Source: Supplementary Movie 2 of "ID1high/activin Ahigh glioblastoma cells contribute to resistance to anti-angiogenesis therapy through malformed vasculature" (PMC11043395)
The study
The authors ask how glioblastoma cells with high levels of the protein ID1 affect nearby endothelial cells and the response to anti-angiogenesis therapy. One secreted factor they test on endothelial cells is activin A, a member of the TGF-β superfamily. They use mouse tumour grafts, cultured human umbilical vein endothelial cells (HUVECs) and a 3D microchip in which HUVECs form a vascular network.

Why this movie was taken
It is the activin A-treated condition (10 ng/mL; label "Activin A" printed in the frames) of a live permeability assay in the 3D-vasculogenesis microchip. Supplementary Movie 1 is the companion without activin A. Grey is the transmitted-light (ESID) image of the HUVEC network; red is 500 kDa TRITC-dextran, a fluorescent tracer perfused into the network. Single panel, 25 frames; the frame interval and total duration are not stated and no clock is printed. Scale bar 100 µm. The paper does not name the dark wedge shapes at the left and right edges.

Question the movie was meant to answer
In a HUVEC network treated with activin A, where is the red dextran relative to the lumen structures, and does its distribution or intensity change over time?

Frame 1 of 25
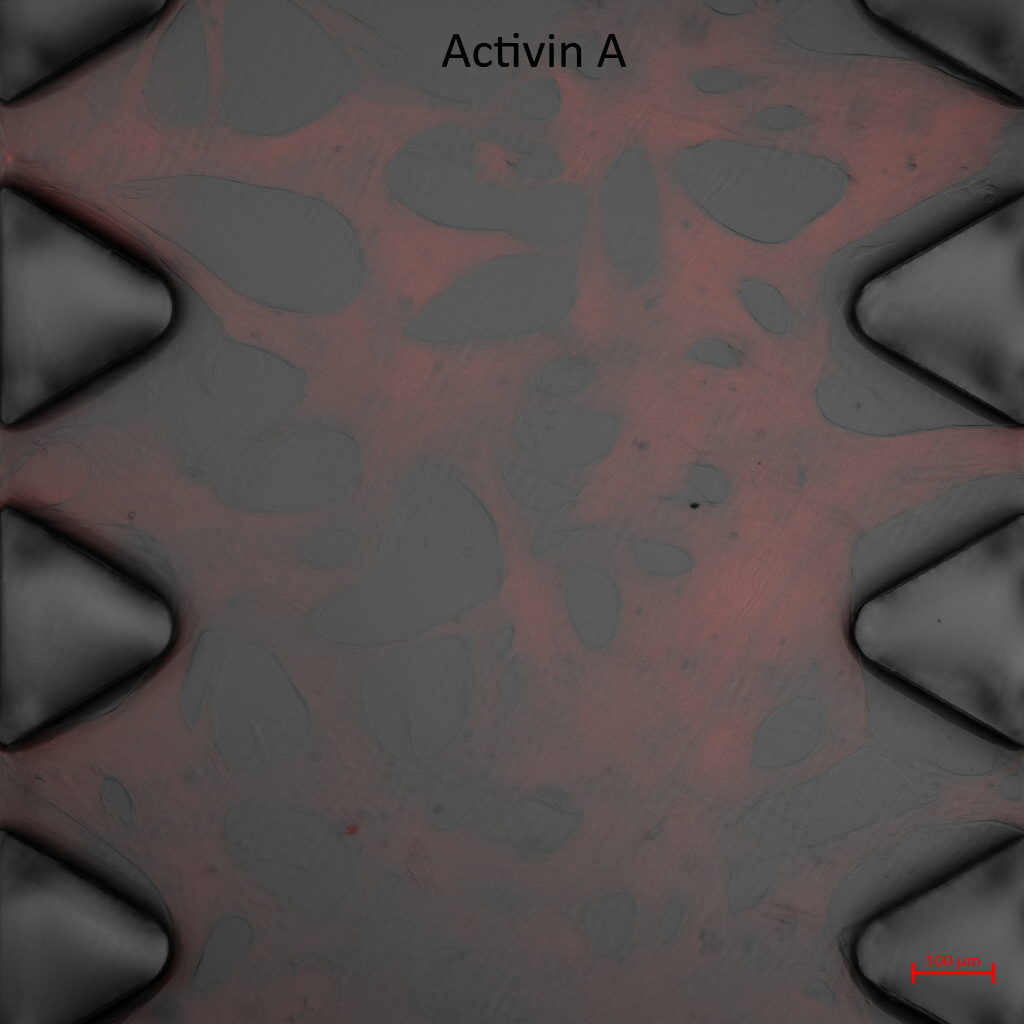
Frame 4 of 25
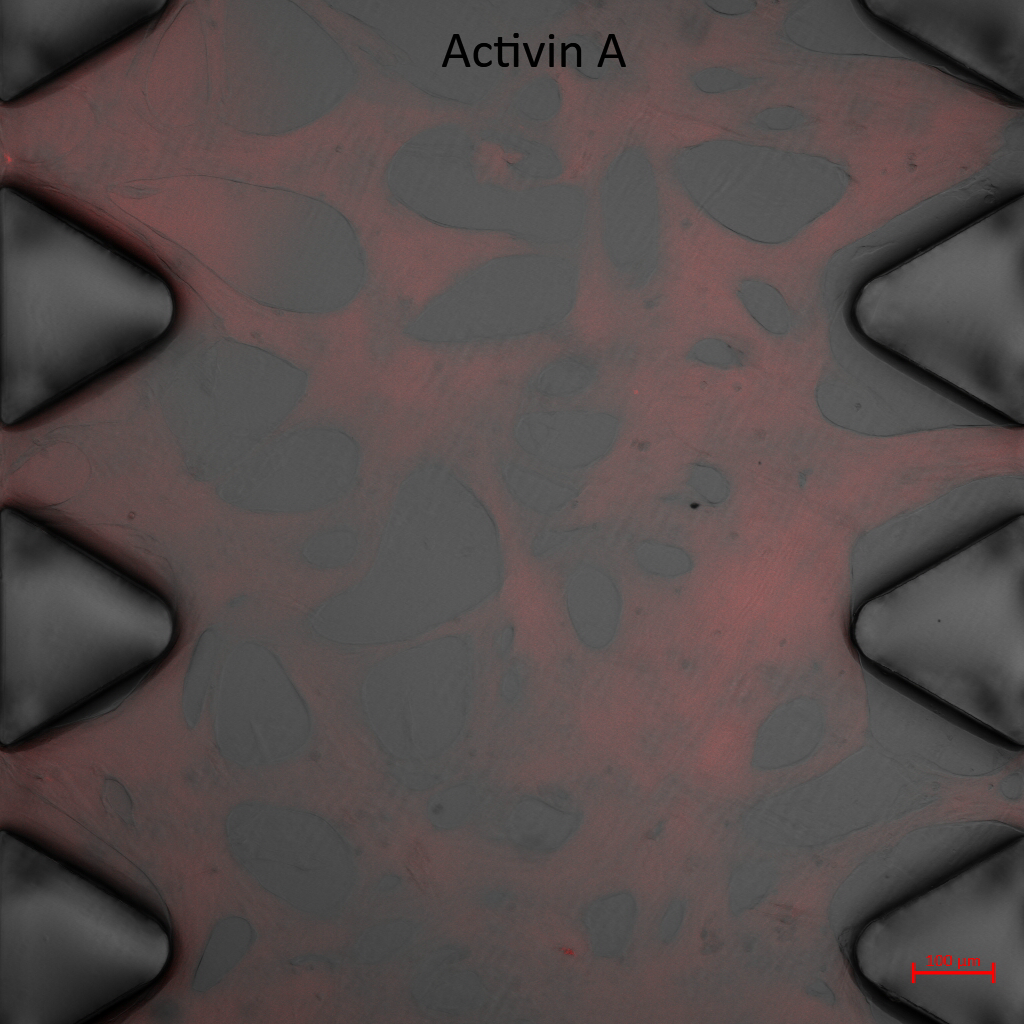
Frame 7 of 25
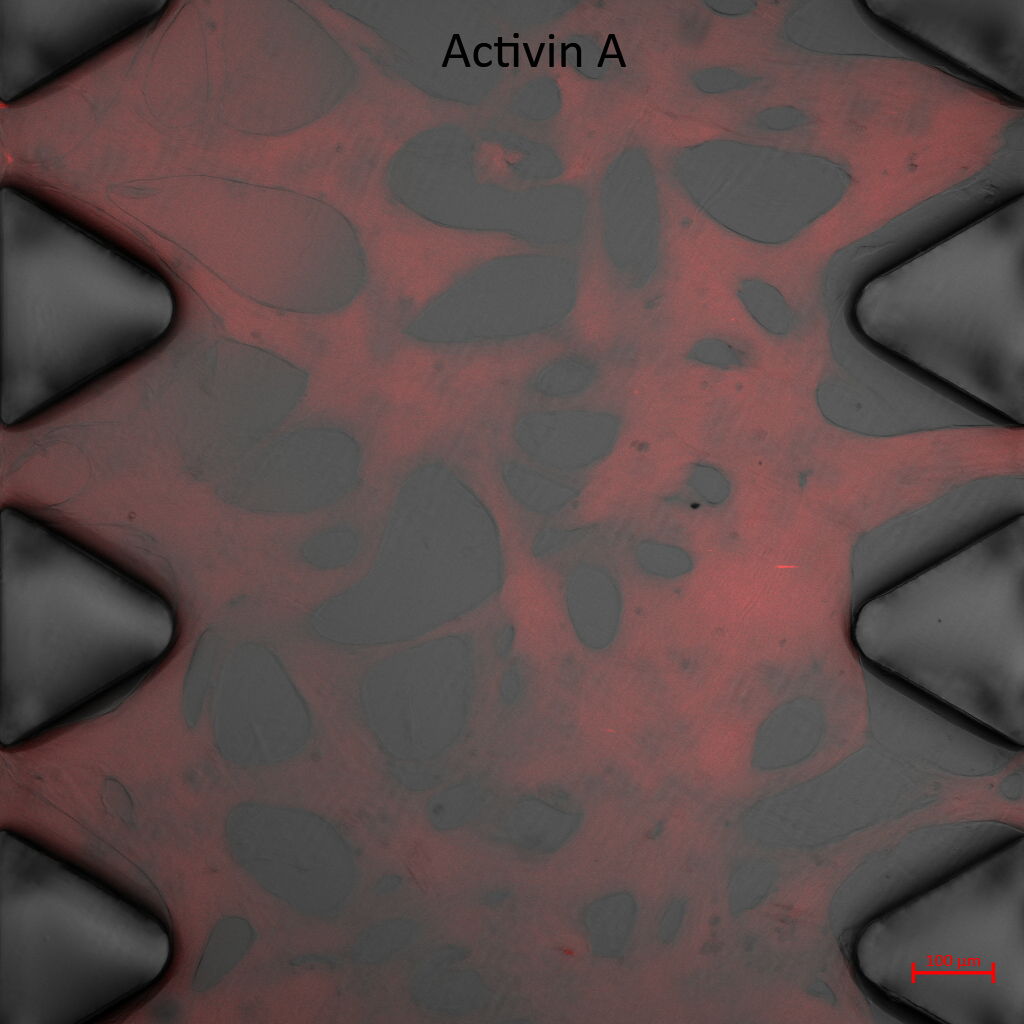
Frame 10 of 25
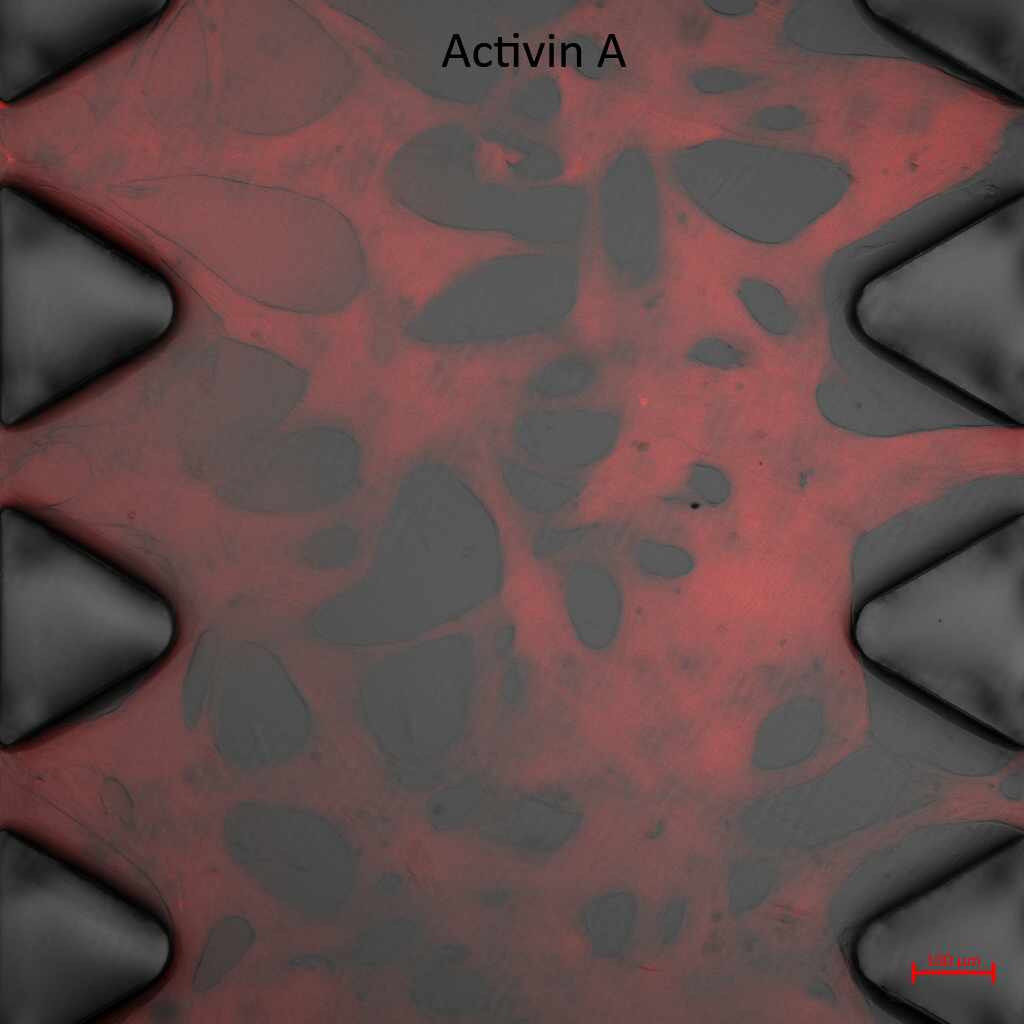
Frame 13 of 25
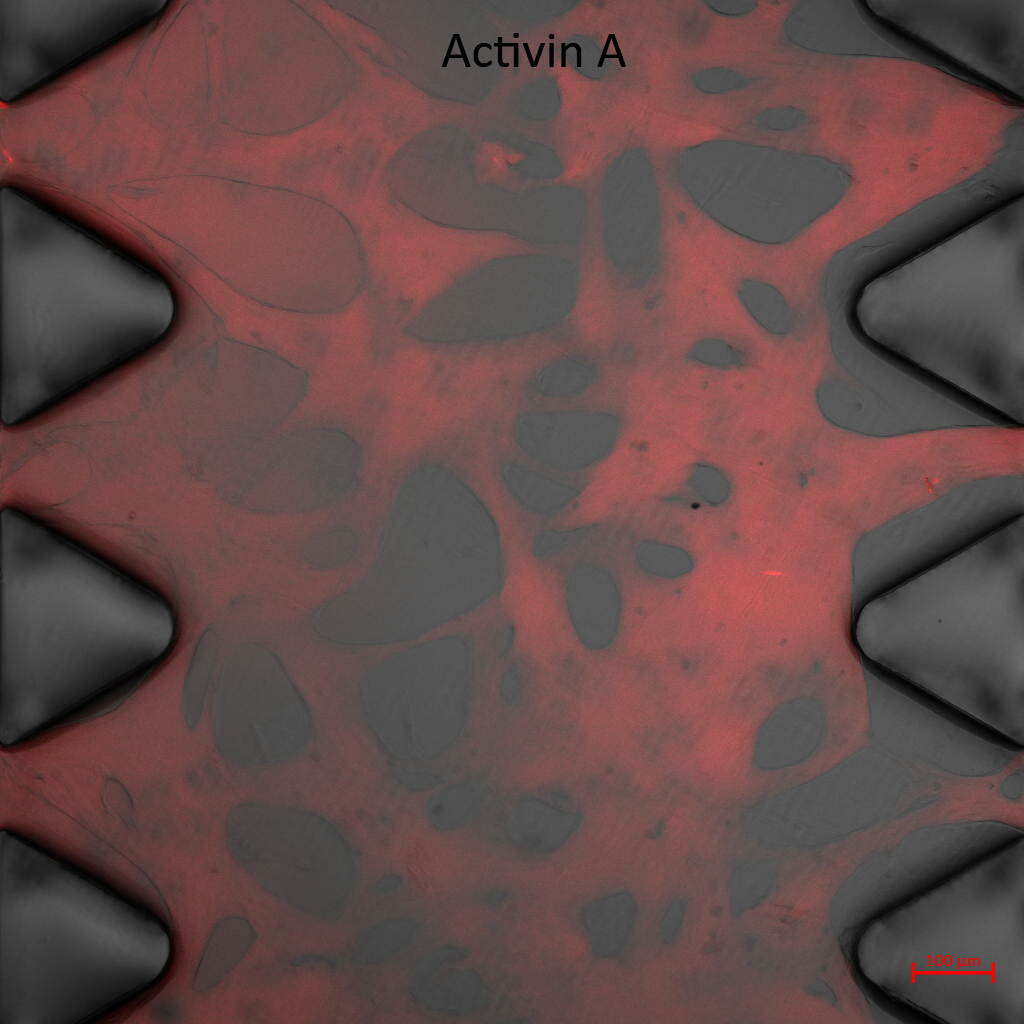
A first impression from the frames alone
Leakage follows side of the chip, not local tracer level. Seen: islands toward the left posts and upper centre fill progressively. Islands and gel collars beside the right posts stay almost dark to frame 25, although they border the brightest lumen. Established: for a uniform wall, flux should rise with the concentration difference, so the right side should leak at least as much. Inference: barrier quality, pressure or the sealing of the gel edge differs across the chip, so a single permeability value for the field would mix two populations. It also leaves open whether a soluble factor given to the whole network caused the leak.

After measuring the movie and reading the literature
Dye reaches the gel from one side
In one activin A-treated and one untreated vessel chip, red dye appears in the gel mainly on the left half while gel beside equally bright or brighter vessels on the right stays dark, so how red the gel gets depends on position and not simply on how much dye the neighbouring vessel holds; why is untested.

The mechanism cannot be settled from these movies, and the most direct new test of my preferred one was null in the treated movie: a left-gap source fits uptake better than the neighbouring vessel in only 9 of 20 filling islands. What follows separates what is seen from what is guessed.

Seen. With activin A, all 9 left-third islands end at 0.49 or more of the dye level in their neighbouring vessel, while 7 of 8 right-third islands end at 0.05 or less, beside vessels as bright or brighter. Five of six right gel-collar points stay below 1 next to vessel signal of 88-116. Position predicts filling (rho -0.84), local vessel dye hardly does (+0.33). The trend holds in top, middle and bottom bands, but not within the left third alone. Filling starts around frame 6 at the left and frame 24 past the middle, and a front crosses the tear-drop island from its left tip. The left rim is brighter in 16 of 16 islands, though only 6 of these are free of a brighter left vessel.

The one untreated movie shows the same polarity, weaker and later (rho -0.82), so treatment did not create the side. It is patchier: 4 of 8 left islands barely fill.

Guess. Dye may enter at the left gel edge and spread through connected gel, the right edge being tighter: about 45%. In the untreated movie, five of five filling islands start late (frames 15-20) although their vessels carry dye from about frame 5, and a left-gap source beats the vessel. But a vessel source with an 11-16 frame lag fits too, only 2 of 4 islands there have the brighter left rim, one island fits a farther gap better, and gap 3 fills from the network side. Pressure across the chip (25%) and weaker left walls (20%) stay open. The supplement describes lining channels with endothelial cells for the angiogenesis chip, and no such step for this one; nothing shows the edge was open.

For the paper. Figure 3B pools gel fluorescence; I found no mention of side in the passages, figures and supplement pages read. Other activin A fields in Figure 3A are filled on both sides, and fixed-chip and cell-layer assays are independent, so the activin A effect may well be real. These two movies alone cannot assign the leak to vessel walls. That dye can enter gel from the channel is already recognised (PMC5556097). This is a measurement caveat of a known kind.

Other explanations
(a) Left-side vessel walls leakier, perhaps opening after a delay: about 20%. For: 11-16 frame lag fits; 9 of 20 null; (iv)-(vi) above. Against: onset marches rightward across islands. (b) Pressure or interstitial flow across the chip deciding where dye enters gel: about 25%; may combine with the best explanation. For: control lumen and gap 3 fill right to left, so left is the downstream end there. Untested: no pressure data. (c) Left tint is lumen above or below the plane: about 6%. Against: left islands are black at frame 1 beside red lumen and fill progressively. Not excluded without a stack. (d) Saturation, illumination, gain: about 2%; the right lumen is brightest. (e) Activin A creates the side: about 2%; the untreated movie has the same side. Whether activin A enlarges leakage is not decided here: middle median 0.23 against 0.010, n=1 each, and the treated movie starts with more dye (frame-1 mean 8.0 against 1.9).

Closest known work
Nearest: PMC5556097 (opened passages): HUVEC network between two media channels; states that dextran entered through the lumen exclusively and not through the fibrin gel, and shows a dextran gradient in fibrin from one channel before lumens open. Same: gel-side entry of dextran is recognised and must be excluded. Left as new: only that in this dataset gel redness is strongly side-dependent in both the treated and untreated movie. Others opened: PMC7787972, leak-free seals where networks meet channels, opposite outcome; PMC8705798, HUVEC monolayers on both gel walls, no side test; PMC11252484, 70 kDa permeability in AIM Biotech chips; PMC6944695, AIM Biotech chip, no dextran side map in passages read; PMC9665962, out/in dextran ratio, no side map in passages read. Ten searches; abstract-level only for the rest.

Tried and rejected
Rejected as drivers: local lumen level (rho +0.33 treated, -0.22 control), island area (0.29, -0.24), y (-0.05, 0.12); saturation. Went against or failed to support my reading: nearest-gap driver 9 of 20 in the treated movie; free-lag lumen fits control; control left rim brighter in 2 of 4; x trend absent within the left third (+0.14 treated, -0.21 control); 4 of 8 left control islands <0.1; island 34 fits the farther gap. Inside dark right islands red drops to near floor within 8-12 px of the wall: edge blur or a very small wall leak, cannot be separated. My first draft claimed 60% for left-edge entry and did not report the control rim result; both corrected. Not possible: speed in real units, edge staining, pressure.

